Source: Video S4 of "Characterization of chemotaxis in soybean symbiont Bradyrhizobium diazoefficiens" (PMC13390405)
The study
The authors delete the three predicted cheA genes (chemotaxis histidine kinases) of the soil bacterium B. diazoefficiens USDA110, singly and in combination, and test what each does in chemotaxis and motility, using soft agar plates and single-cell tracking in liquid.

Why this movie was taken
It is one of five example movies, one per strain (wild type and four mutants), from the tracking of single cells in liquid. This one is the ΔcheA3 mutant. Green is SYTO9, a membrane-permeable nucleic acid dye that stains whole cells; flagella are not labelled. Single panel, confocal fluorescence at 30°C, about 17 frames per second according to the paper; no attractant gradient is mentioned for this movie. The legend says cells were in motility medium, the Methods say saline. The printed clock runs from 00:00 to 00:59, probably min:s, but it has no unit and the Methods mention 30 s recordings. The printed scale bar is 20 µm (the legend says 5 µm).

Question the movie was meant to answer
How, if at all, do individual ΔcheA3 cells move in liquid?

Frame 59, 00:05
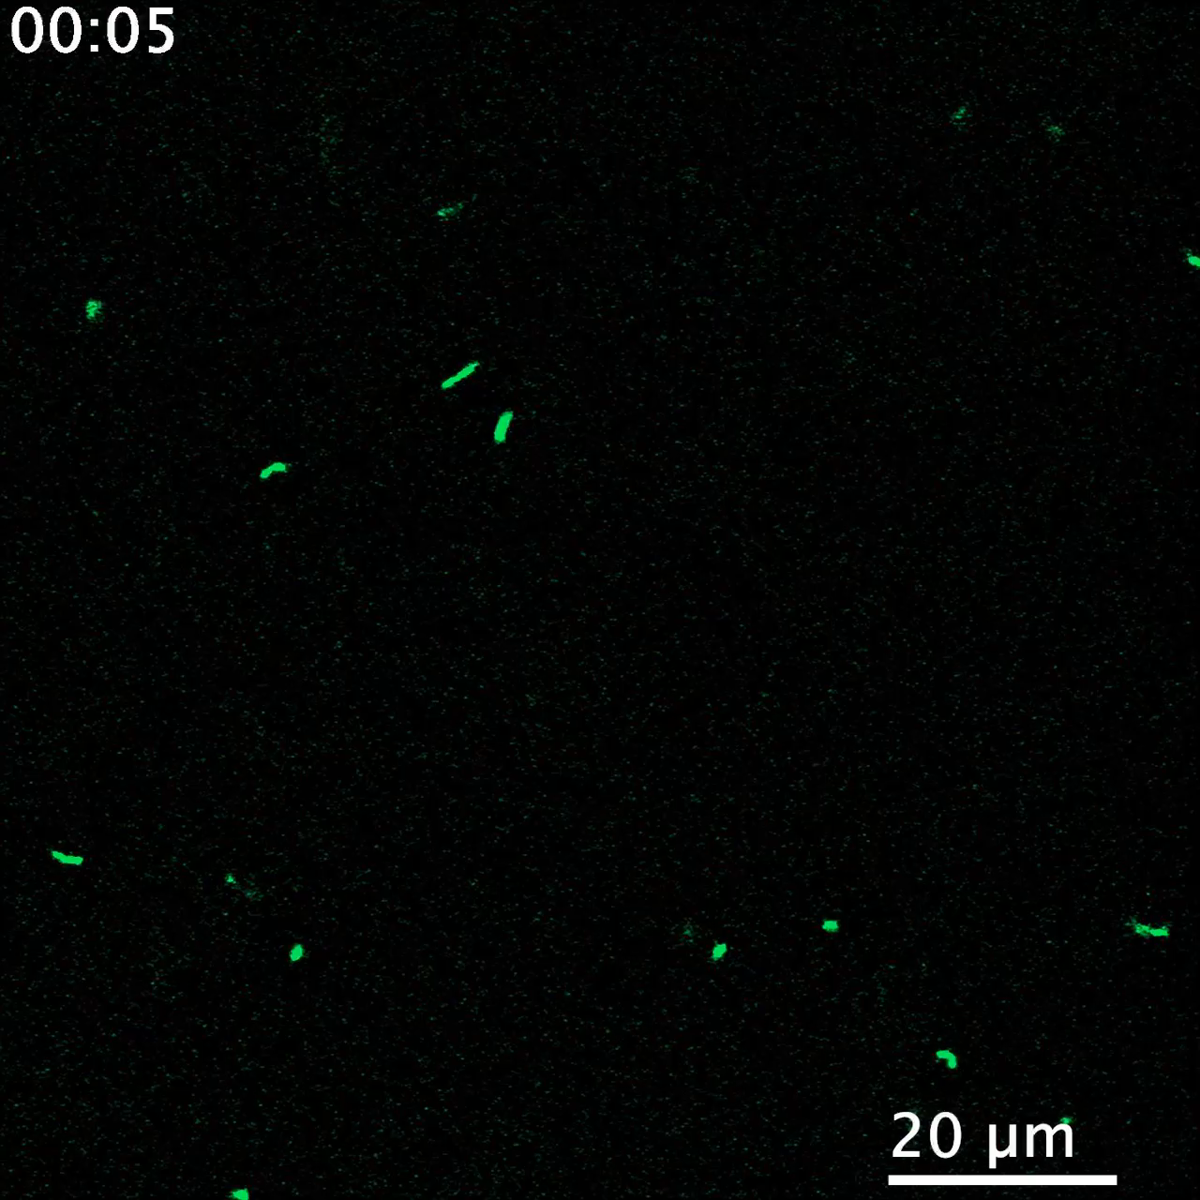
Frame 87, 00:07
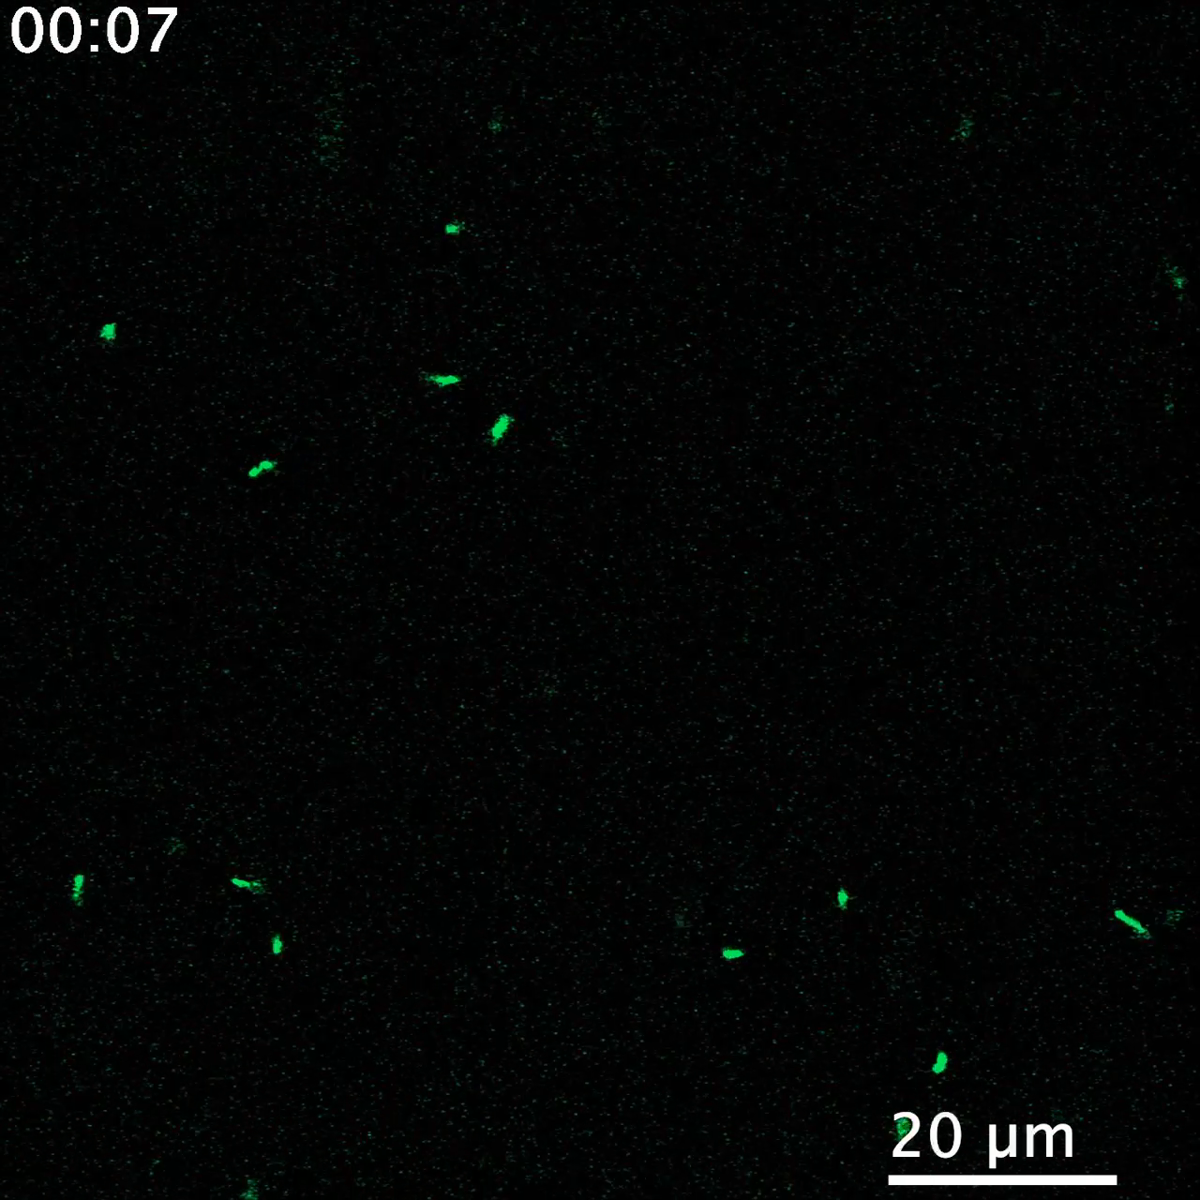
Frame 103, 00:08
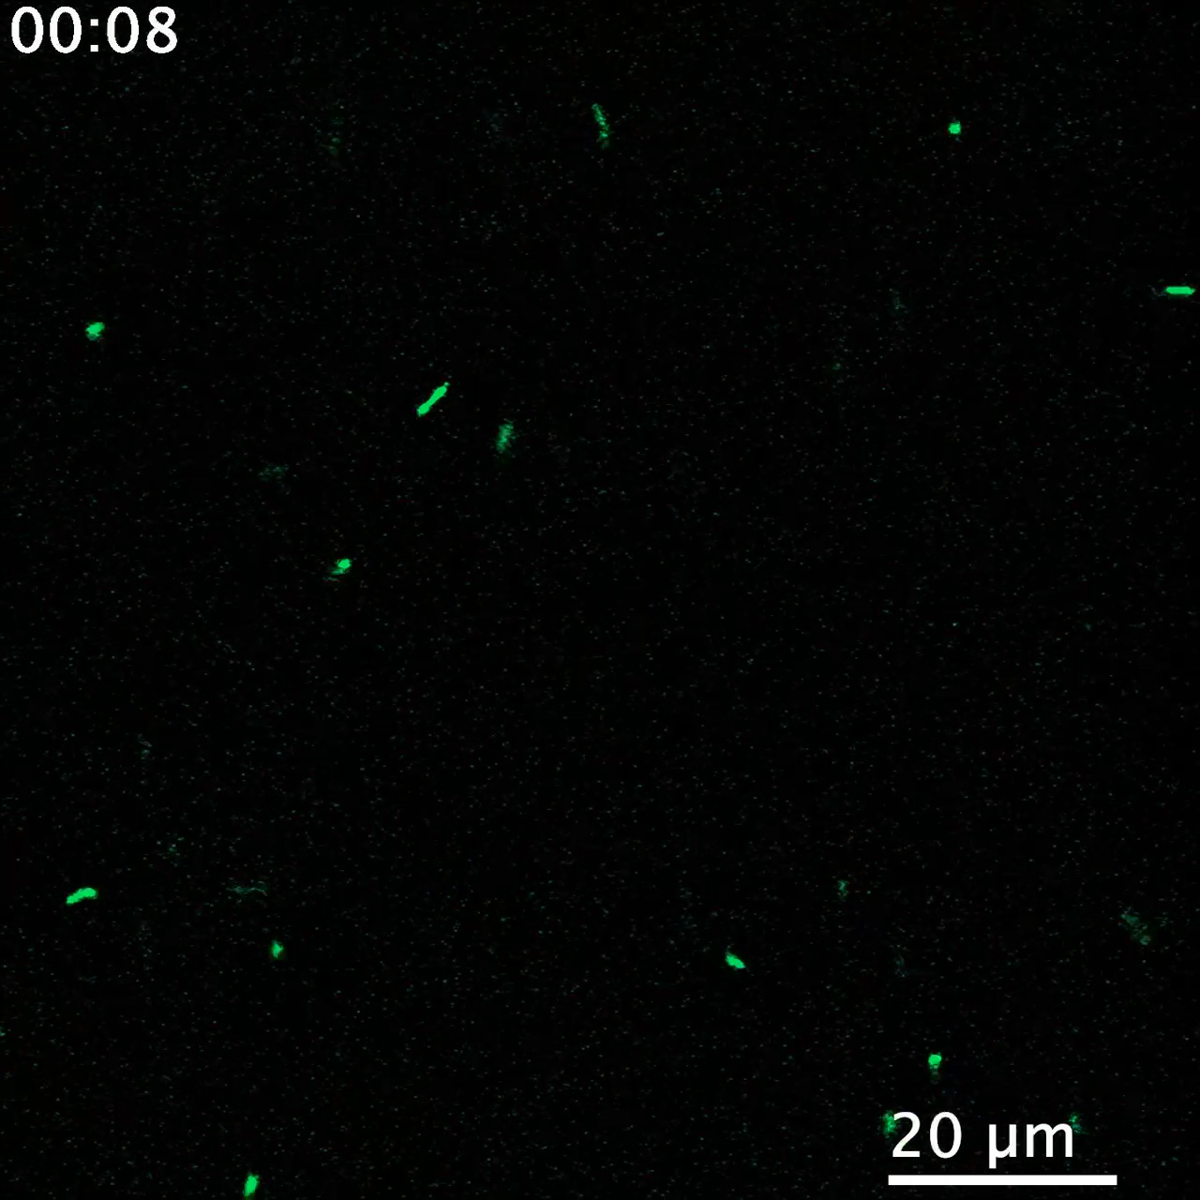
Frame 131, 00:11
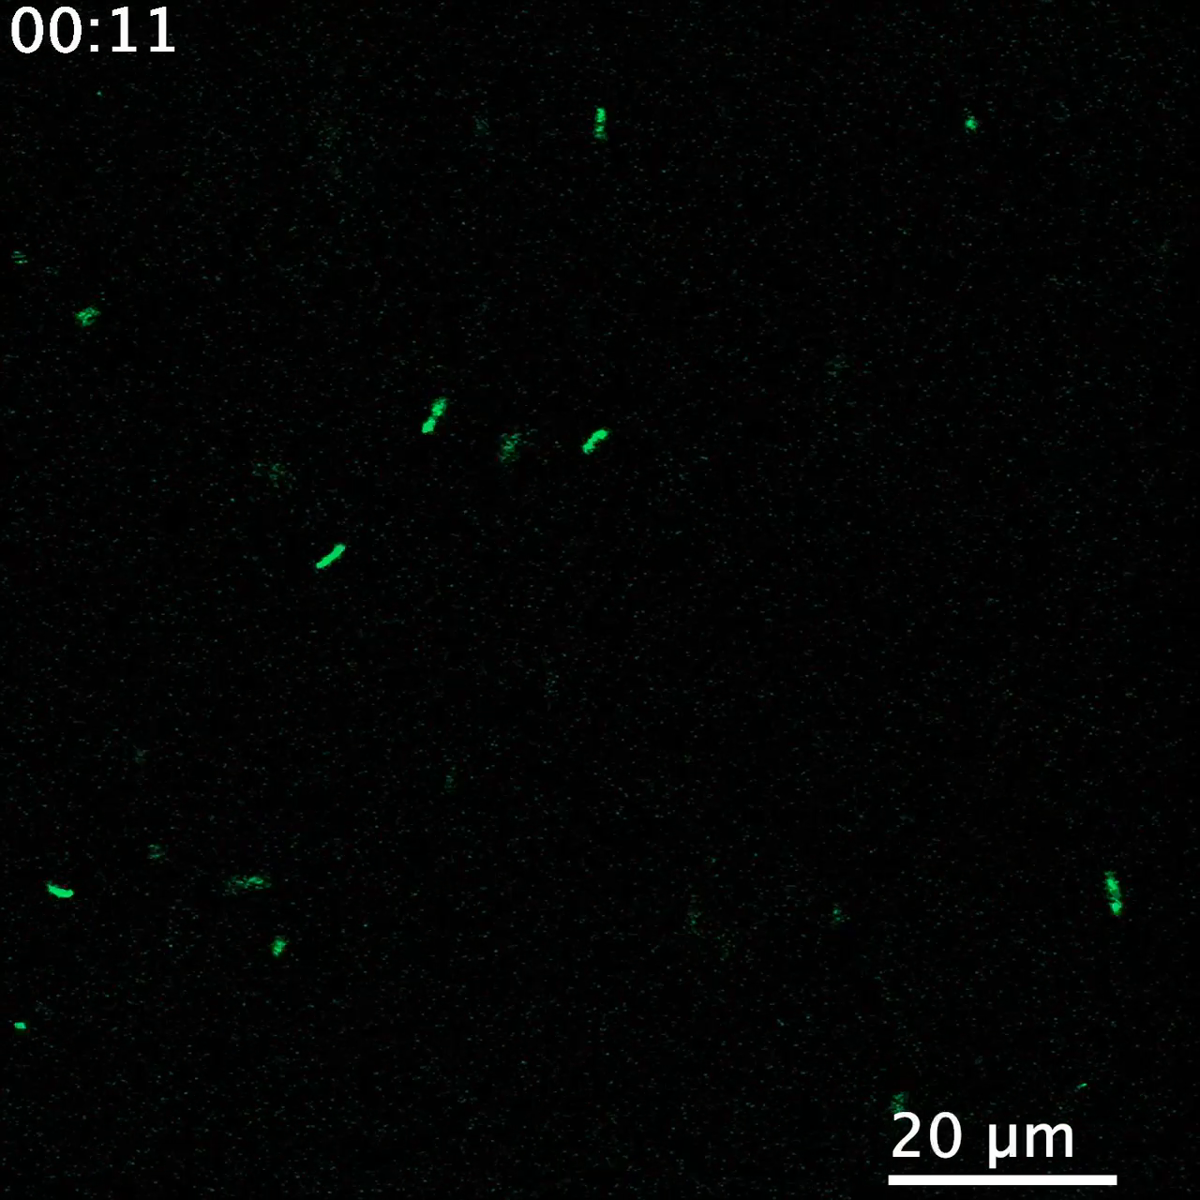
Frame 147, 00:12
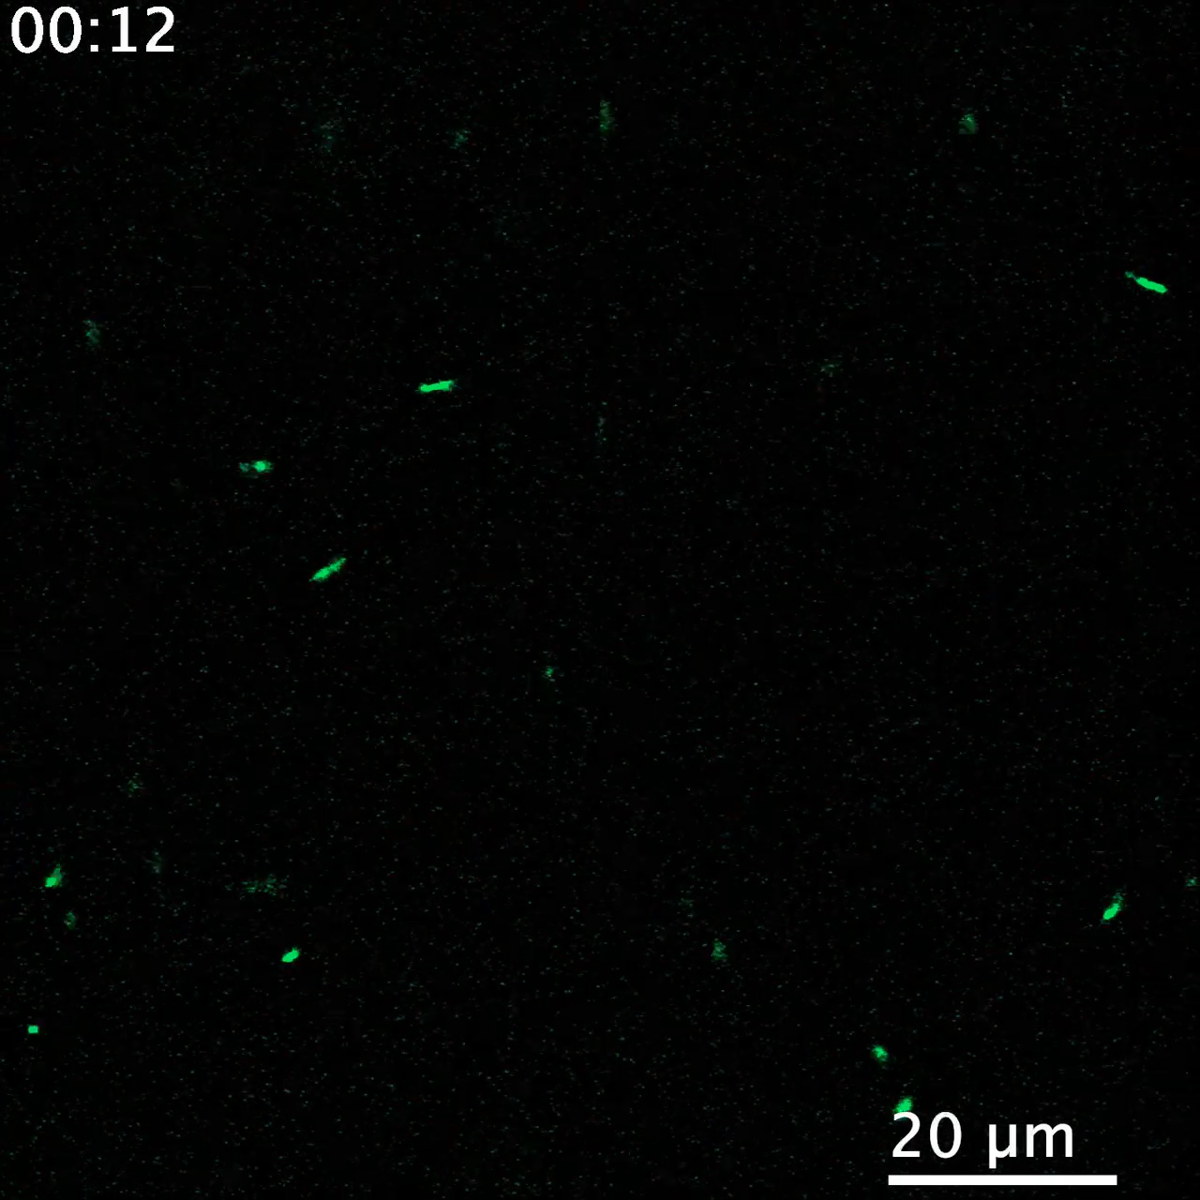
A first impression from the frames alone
Many idle cells stay home for 15-50 s, so the idle majority may not be freely diffusing. Seen: on the contact sheets, a cell recurs at each of several places for about 15-50 s by the clock within a patch roughly 2-5 µm wide. Examples are the cell left of the central pair (about 3 x 1 µm over about 15 s), the lower-left rod (about 2.5 x 4 µm over about 28 s) and the scale-bar cell (about 3 x 3 µm over about 33 s). My notes gave r.m.s. shifts of about 1.1 µm at 1 s and 1.9 µm at 4 s, yet only about 2 µm at 7 s, and the apparent diffusion coefficient fell from about 0.35 to 0.14 µm²/s. Known: free diffusion at 0.15-0.3 µm²/s would typically carry a cell 4-6 µm in 30 s, with no flattening. Inference: many idle cells may be slowed or loosely held, by near-wall drag, a flexible polar tether or a viscous layer. This goes against my earlier conclusion that they fit free Brownian rods.

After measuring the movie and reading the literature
Idle bacteria that linger mostly just diffuse
Non-swimming cells of this soil bacterium do stay within a few micrometres for tens of seconds, but as a group they keep spreading about as fast as freely jiggling rods should, so there is no sign that most of them are held in place.

The first reader saw idle ΔcheA3 cells stay in one area for 15-50 s and inferred that many are loosely held.

What could not be tested comes first. The movie gives no height above the glass and no killed-cell control, and a single-cell test for a 1.5 µm tether would succeed only 28% of the time. So individual cells cannot be cleared; the group can be tested.

The lingering is real for three of the five named cells. The lower-right rod travels about 7 µm, and the lower-left spot is used by more than one object.

The inference about the majority does not hold. Held cells must stop spreading, yet mean squared displacement of 60 slow tracks rises from 1.18 µm² at 1 s to 7.9 at 8 s and 15 at 16 s; tethers of 1-2 µm would level at 2-7. Following the same tracks, the 8 s/1 s ratio was 7.7 on 30 tracks and the 16 s/1 s ratio 16.1 on 18, against 7.4 and 14.8 for simulated free diffusion. The field drifts about 4 µm in one direction over the movie; removing this gives 6.9 and 13.2, still within range, as do strict-linking values of 5.8 and 10.9, the first only just.

Some measurements lean the other way. Median ratios are below simulation at 16 s (P 0.06) and, with strict linking, at 8 s (P 0.043). The scale-bar cell is among the lowest (quantile 0.017). But only 2 of 30 cells fall below 0.05 at 8 s and 1 of 18 at 16 s, as chance predicts. A held minority therefore remains possible.

The diffusion itself, 0.23-0.33 µm²/s, is near the calculated 0.30-0.43 for free rods of this size. That wall drag, size mix or track loss explains the small shortfall is inference. So is the idea that picking recurring cells by eye favoured walks that linger by chance.

In the four other movies, wild type included, cells also linger and long-lag ratios fit free diffusion, on 4-9 tracks each. Nothing suggests a ΔcheA3 trait.

One upper-right cell makes slow 3-4 µm loops. Circling and rotating tethered cells are known in this species.

The source paper already says that most cells are non-motile and move by Brownian motion only, and filters them with killed-cell controls. Its tracking figures, Fig. 5 and Figs S2-S4, show no displacement curve for idle cells. Truly adhering bacteria move only nanometres. The finding is ordinary.

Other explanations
1. Most idle cells held within 1-2 µm r.m.s.: about 5%. A group held that way would level at 2-7 µm²; the pool reaches 15, and several long tracks shift 4-13 µm net.
2. A minority held, perhaps up to a third: about 20%, not excluded. For: low medians and the three low cells. Against: the number of low cells matches chance. Low per-cell power prevents a decision. The fraction is a rough estimate, not a fit.
3. Near-wall drag as a modest contribution: plausible, about 25%, compatible with free diffusion; height untested.
4. Common drift hiding confinement: there is some, about -4.3 µm in y over the movie (-3.2 with gap 1), but removing it leaves every pooled ratio inside the Brownian range.
5. Identity swaps in gaps inflating spread: gap 1 reduces the ratios but keeps the pooled 8 and 16 s values in range.
6. Active loop-maker misread as idle: 1 cell, upper right, frames 179-361 and 511-681; MSD rises about 13-fold from 0.17 to 1 s (track median 4.7), then falls from 2 to 4 s; turning P 0.033 and 0.013 uncorrected over 42 tracks and of opposite sign.

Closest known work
Nearest: PMC13390405 (source, opened) states that the non-motile majority moves by Brownian motion only. Same conclusion; what is left as new is only an MSD check of it on 30 long tracks in one movie.
PMC9069135 (opened, passages): suspended non-motile B. subtilis show Brownian motion scaling with temperature and viscosity; different species, same physics.
PMC5491521 (opened, passages): adhering bacteria show confined motion, MSD levelling within 10 s, amplitudes of tens of nm and rarely 250-300 nm. Differs from the micrometre-scale, near-linear spreading here.
PMC4823718 (opened, passages): B. diazoefficiens near glass swims in closed circles, and tethered cells rotating about a point were often found; precedent for the single loop-maker.

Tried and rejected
The first detection run returned nothing and was redone at half resolution. Scale-bar text gave false fixed tracks near (91,101) and (94,101) µm; these were excluded. The fast-cell filter removed no track, so the 60-track pooled curve includes the loop-maker and some partly directed tracks, which raise long-lag MSD; the loop-maker was removed for the same-track tests, partly directed tracks were not. Single-cell confinement testing was tried and is too weak to use. Only every second frame was decoded.

